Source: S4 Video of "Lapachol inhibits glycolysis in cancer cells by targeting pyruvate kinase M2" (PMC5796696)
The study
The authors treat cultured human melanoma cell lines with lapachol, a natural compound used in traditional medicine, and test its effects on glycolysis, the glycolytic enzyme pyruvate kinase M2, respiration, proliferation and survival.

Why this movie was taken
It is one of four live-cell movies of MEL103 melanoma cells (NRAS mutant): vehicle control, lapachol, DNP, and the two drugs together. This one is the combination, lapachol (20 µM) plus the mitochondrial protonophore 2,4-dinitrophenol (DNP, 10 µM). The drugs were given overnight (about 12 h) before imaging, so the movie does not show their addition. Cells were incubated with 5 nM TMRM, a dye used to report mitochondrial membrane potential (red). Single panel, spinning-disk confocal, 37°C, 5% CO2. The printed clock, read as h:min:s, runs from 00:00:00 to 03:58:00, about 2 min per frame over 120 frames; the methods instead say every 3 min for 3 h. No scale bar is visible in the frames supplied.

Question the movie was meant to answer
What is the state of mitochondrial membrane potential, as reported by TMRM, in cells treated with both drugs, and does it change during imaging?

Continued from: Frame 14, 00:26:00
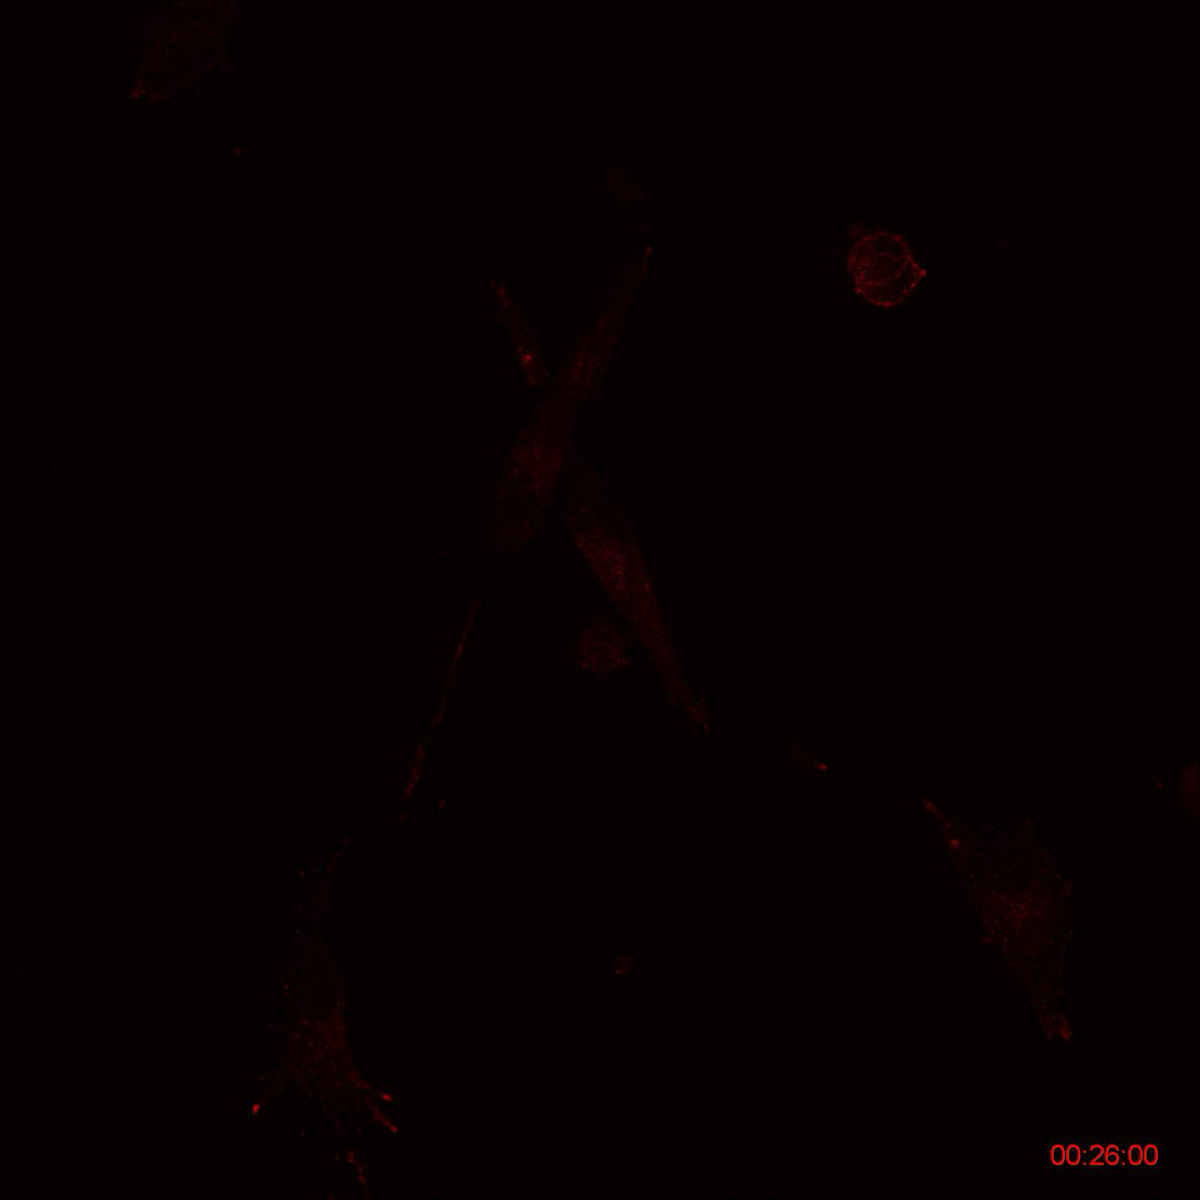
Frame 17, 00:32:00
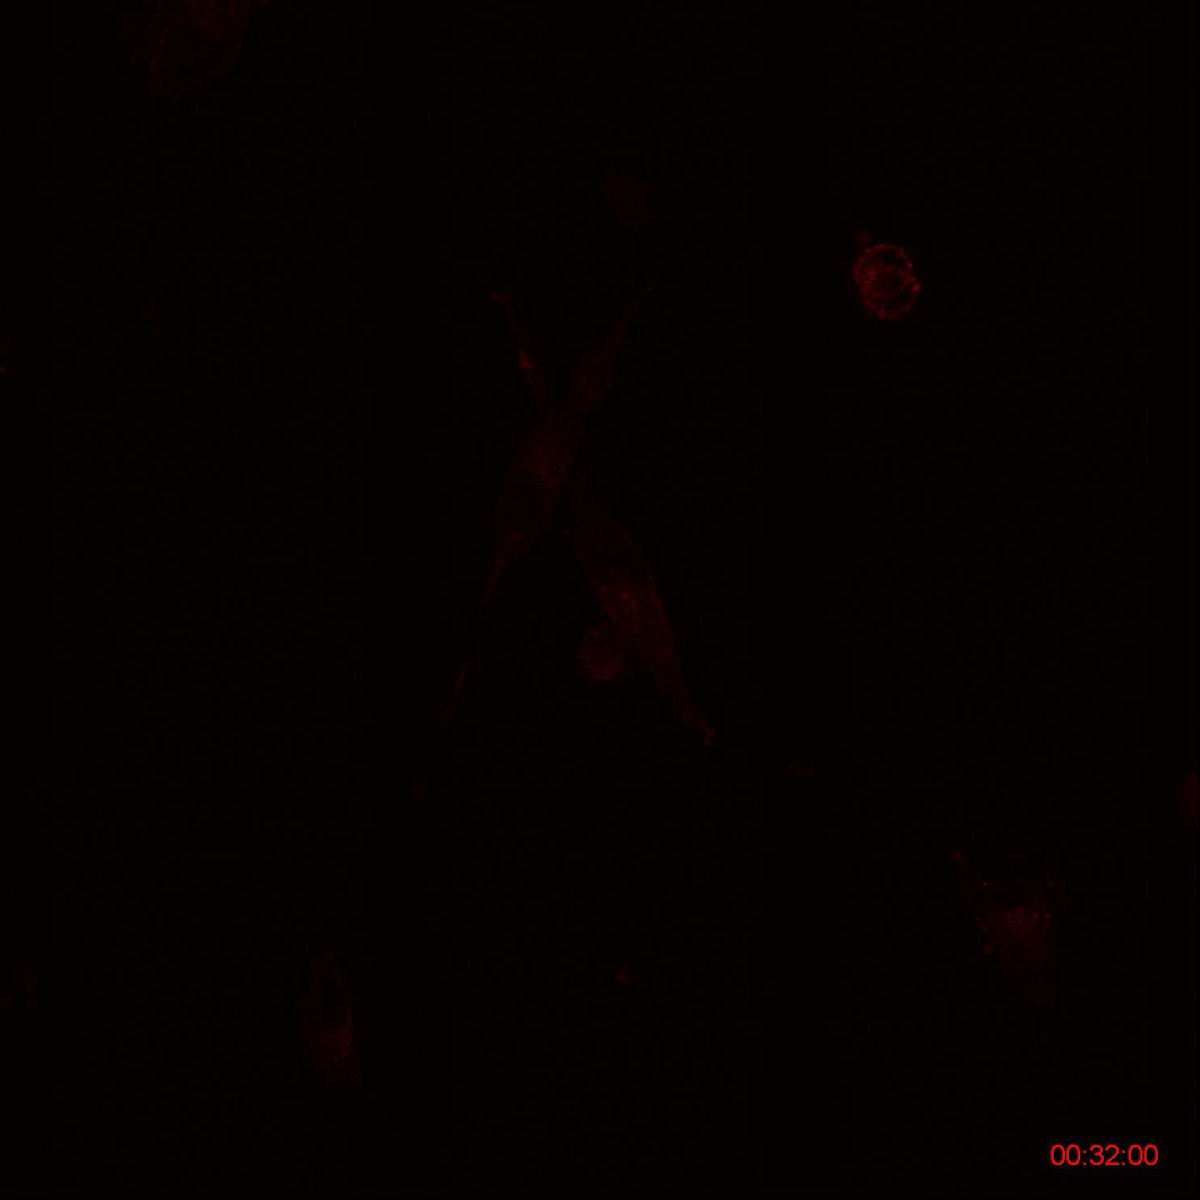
The left central cell has not cut off its tail: by 32 minutes its rear tapers continuously into the outer process again. The TMRM-poor gap, which persisted until 30 minutes, was therefore more likely a raised or mitochondria-poor neck outside the optical section than the rear separation I suggested, although rapid refilling with mitochondria is possible. Its body keeps losing TMRM more slowly: the perinuclear signal is now less than half that of the first frames. Because it falls across sharp and blurred frames alike, focus alone does not account for it.

The abrupt TMRM loss elsewhere is probably focal. Between 30 and 32 minutes, the lower-left and lower-right cells lose their thin processes and tips, leaving only parts of their bodies, while the round cell stays well labelled. A section shifted upward would miss thin, adherent regions yet still cut through a rounded cell, and would also catch the raised neck.

The round cell's strands flatten together by 28 minutes, then reopen around two large dye-poor compartments. Such rapid reversals favour shifting vacuoles or blebs, or the cell rolling. Its TMRM retention shows no abrupt collapse there.

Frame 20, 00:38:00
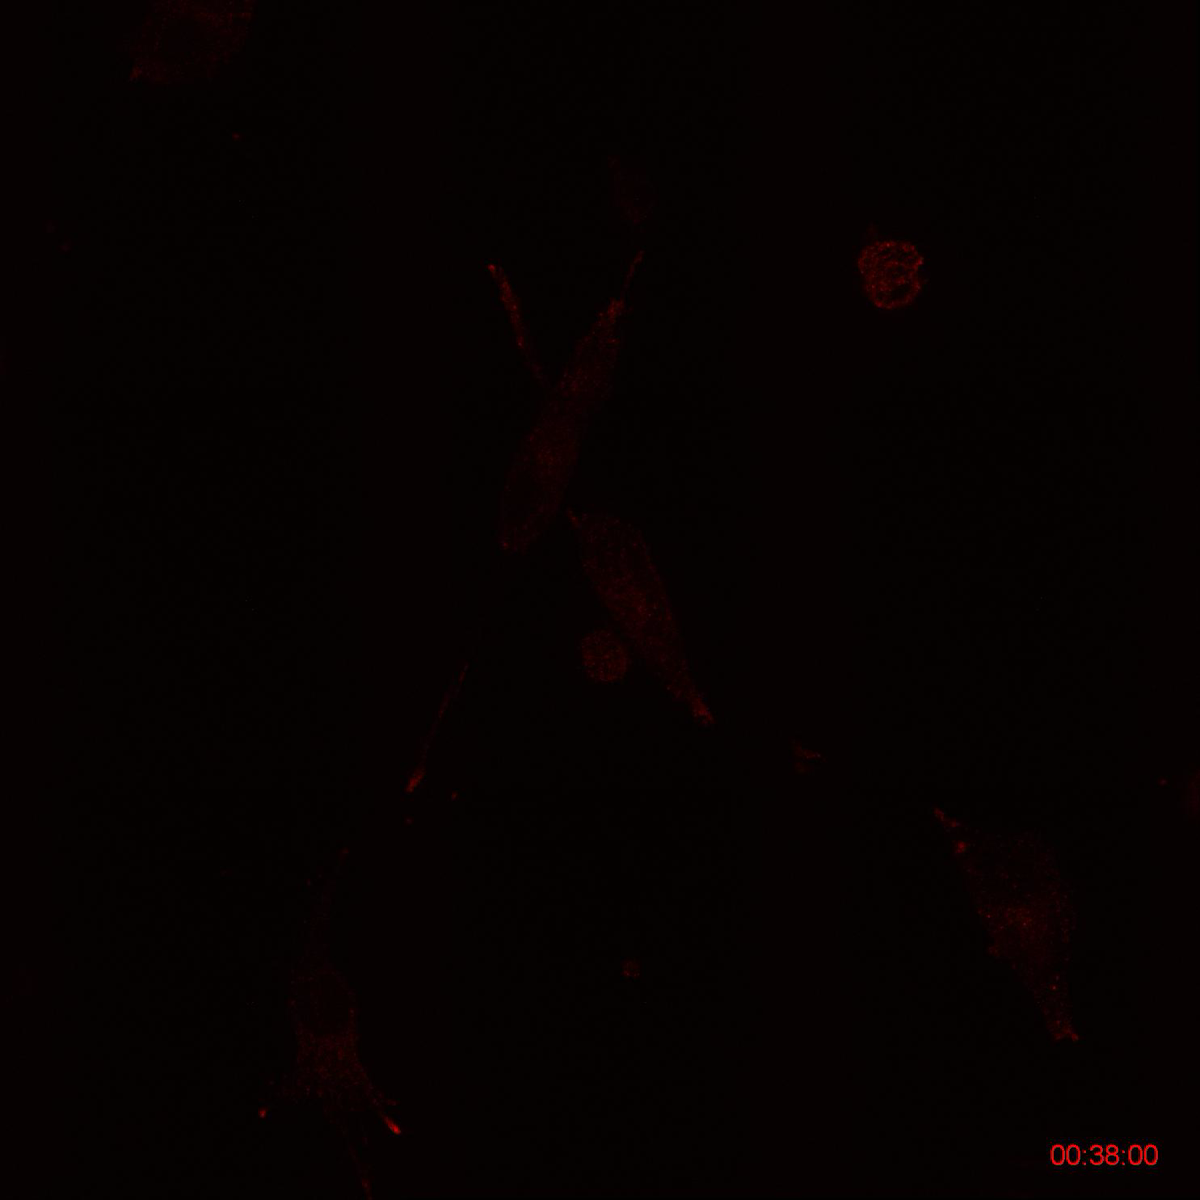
Two losses now separate. The lower-left and lower-right cells regain thin processes and tips at 34 minutes, dim at 36 and regain them at 38, a cycle best explained by focus. The left central cell does not recover with them: its perinuclear TMRM stays at less than half the starting level even when the adherent tips are sharp. That loss is lasting and confined to one cell body, through local depolarization or mitochondria thinning out as the cell flattens; the movie cannot tell which. Its rear gap returns when the tips are sharp and fills when they fade, which supports a neck arched above the substrate.

The small round cell beside the right central cell alternates between a ring and a grain-filled disc, as a rounded cell would if cut at different heights.

The right central cell has withdrawn its faint upper taper from the crossing and ends in a short point against its neighbour's flank. The left arm stays behind, so it may be this cell's abandoned front process, as the crossing reading would predict, or a branch of the neighbour.

The isolated round cell first becomes two-lobed, then compact, with several small pockets replacing its large compartments. Vacuole or bleb remodelling, or rolling, fits.

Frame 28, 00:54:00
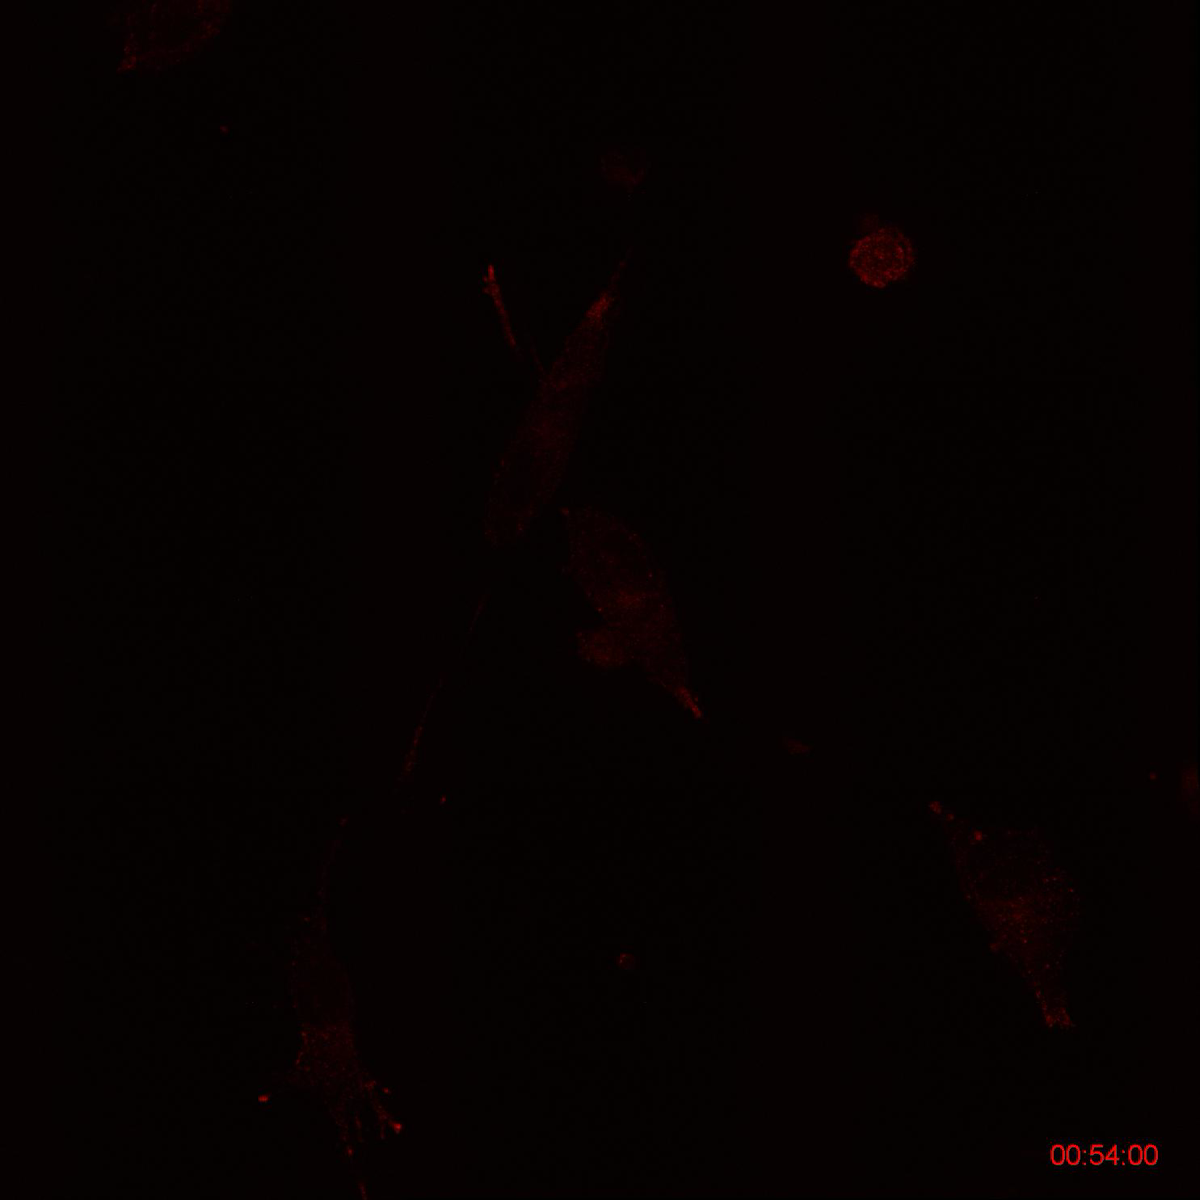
The lower-left cell now puts out a small fan of processes at its lower end, so the cytoskeleton is still remodelling with both drugs present. At 38 minutes this end carried two main TMRM-positive tips; extra fingers appear beside the right-hand one from about 44 minutes and persist to 54. Actin-driven protrusion probably splits the edge and lets mitochondria enter, though retraction around fixed adhesions could also leave fingers.

The left central cell's rear process shows a thin trace across part of its former gap at 54 minutes, while the lower-left tips remain sharp. That supports a continuous, mitochondria-poor neck, but weakens my claim that the gap always returns when the tips are in focus.

The isolated round cell becomes more compact, its pockets giving way to dense grains, with a faint lobe alongside. The small round cell repeatedly appears joined to its neighbour, then distinct, so contact or overlap is likelier than fusion. TMRM stays low overall, with no lasting rise or collapse.

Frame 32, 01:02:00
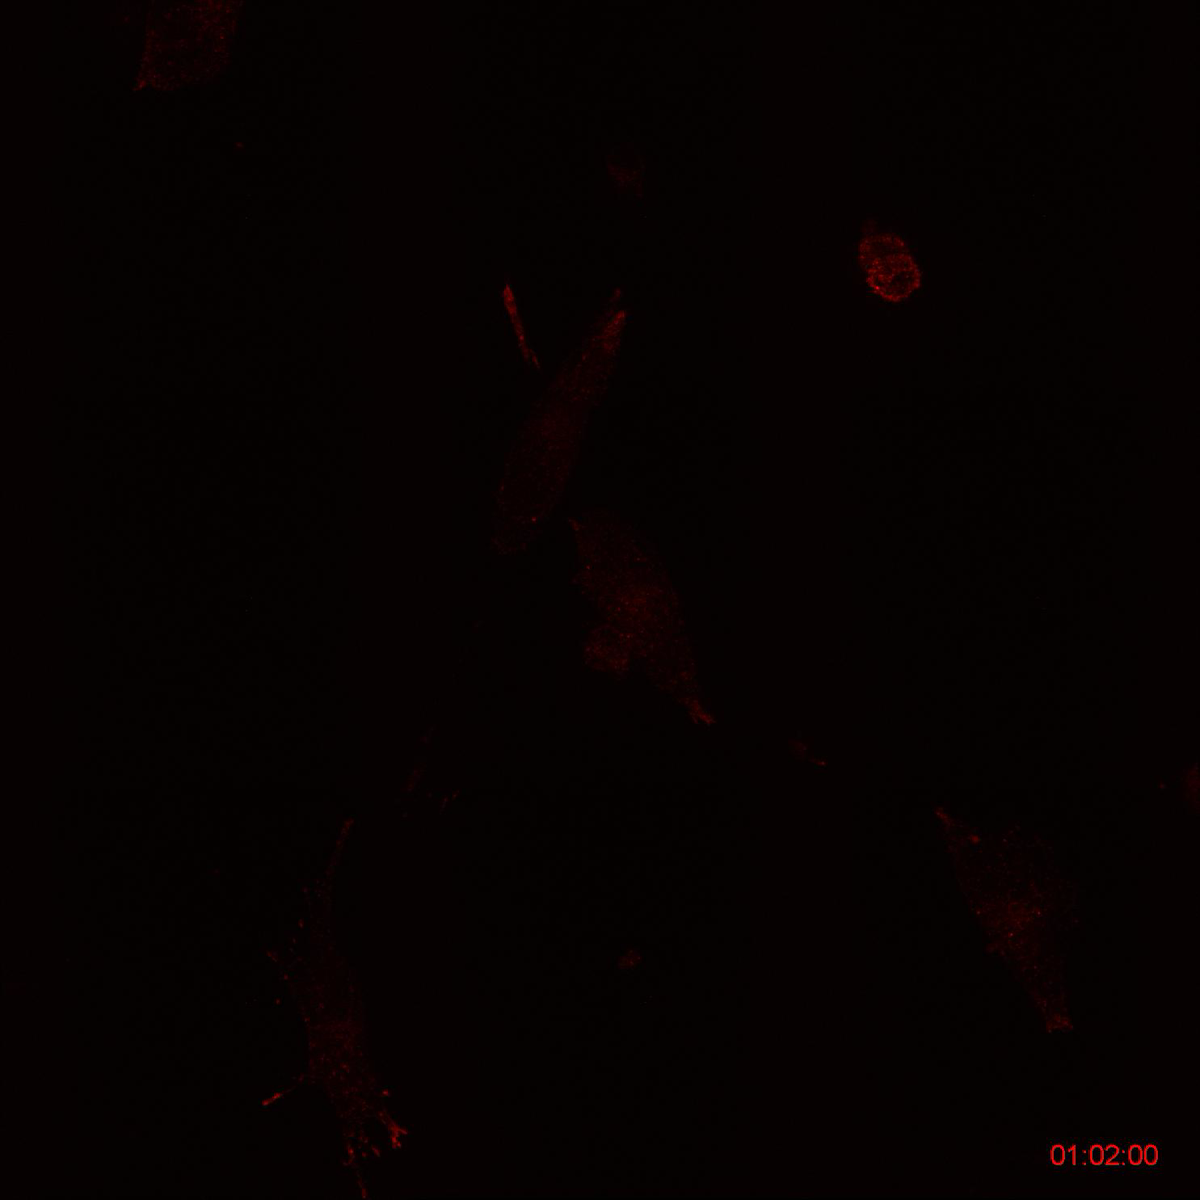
The upper central cell loses the fine extension of its right arm between 54 and 56 minutes, leaving a tapered front with a TMRM-rich tip; a short stub shows again at 62. The cell's shoulder and rounded rear stay nearly in place, so a thin leading process or retraction fibre has been withdrawn or detached without the body advancing or shortening. The left arm keeps most of its length. At 62 minutes the spindle and left arm sit slightly displaced and the arm looks shorter, which is too brief to call retraction. The lack of net progress weakens my picture of steady migration.

The left central cell's rear process also fades to a faint streak and a few grains, although the neighbouring lower-left cell keeps sharp tips. That makes a field-wide focal shift a poorer explanation; the process may be thinning, detaching, or losing mitochondria or their potential.

The isolated round cell stays a compact, grain-filled disc until 60 minutes, then by 62 becomes an oval with a ring-like lower compartment and an upper lobe. Renewed blebbing, vacuole movement or rolling fits. The small round cell separates from and rejoins its neighbour again. TMRM overall remains low, without a field-wide trend.

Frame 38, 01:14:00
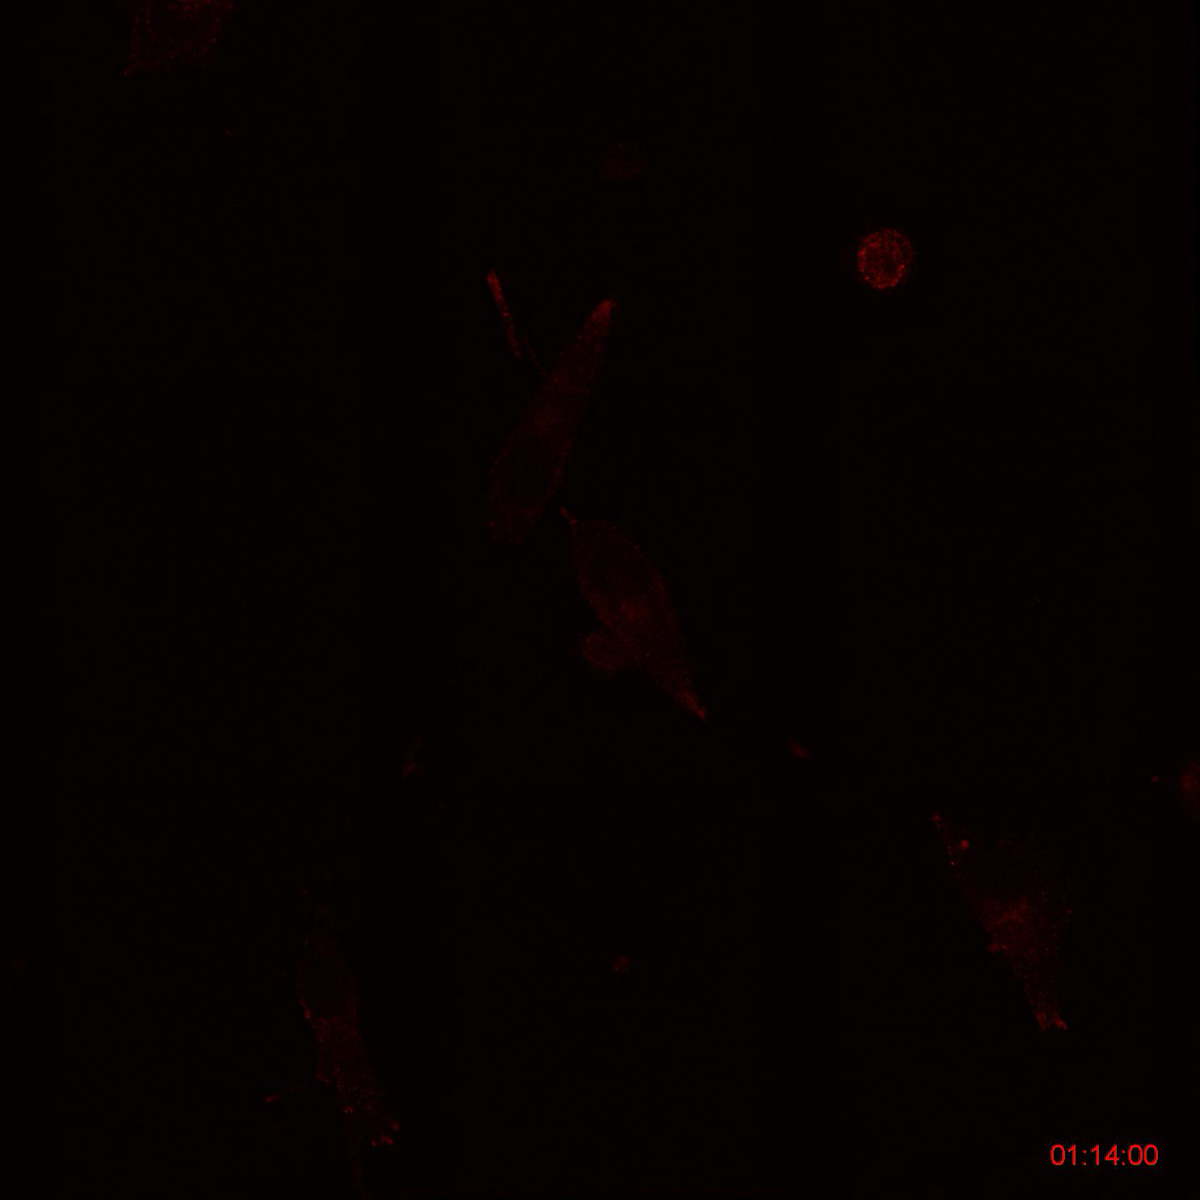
The isolated round cell settles into a steadier shape after nearly an hour of remodelling. Between 62 and 64 minutes its upper lobe disappears and the oval becomes a compact disc, which stays round through 74 minutes with TMRM-positive grains and, by the end, a darker centre. Its outline is now about two-fifths smaller than at the start, while TMRM is about two-fifths denser within it and the total is little changed or slightly lower. That fits mitochondria packed into a smaller section better than a rising potential. A retracted bleb and a taut actomyosin cortex would fit, although the cell could also have rolled.

The central pair holds its shape: both front arms keep their length. A thin trace repeatedly runs from the left arm to the flank of the upper spindle-shaped cell. It could be a branch of that cell, or the remnant of the lower cell's front process passing beneath it.

The lower-left cell keeps its upper process and lower fingers sharp until about 68 minutes, then they dim through 74, though faint tips remain, while the lower-right cell keeps sharp tips. Retraction, local lifting out of focus or falling TMRM could explain this. Overall signal remains low, without a field-wide collapse.

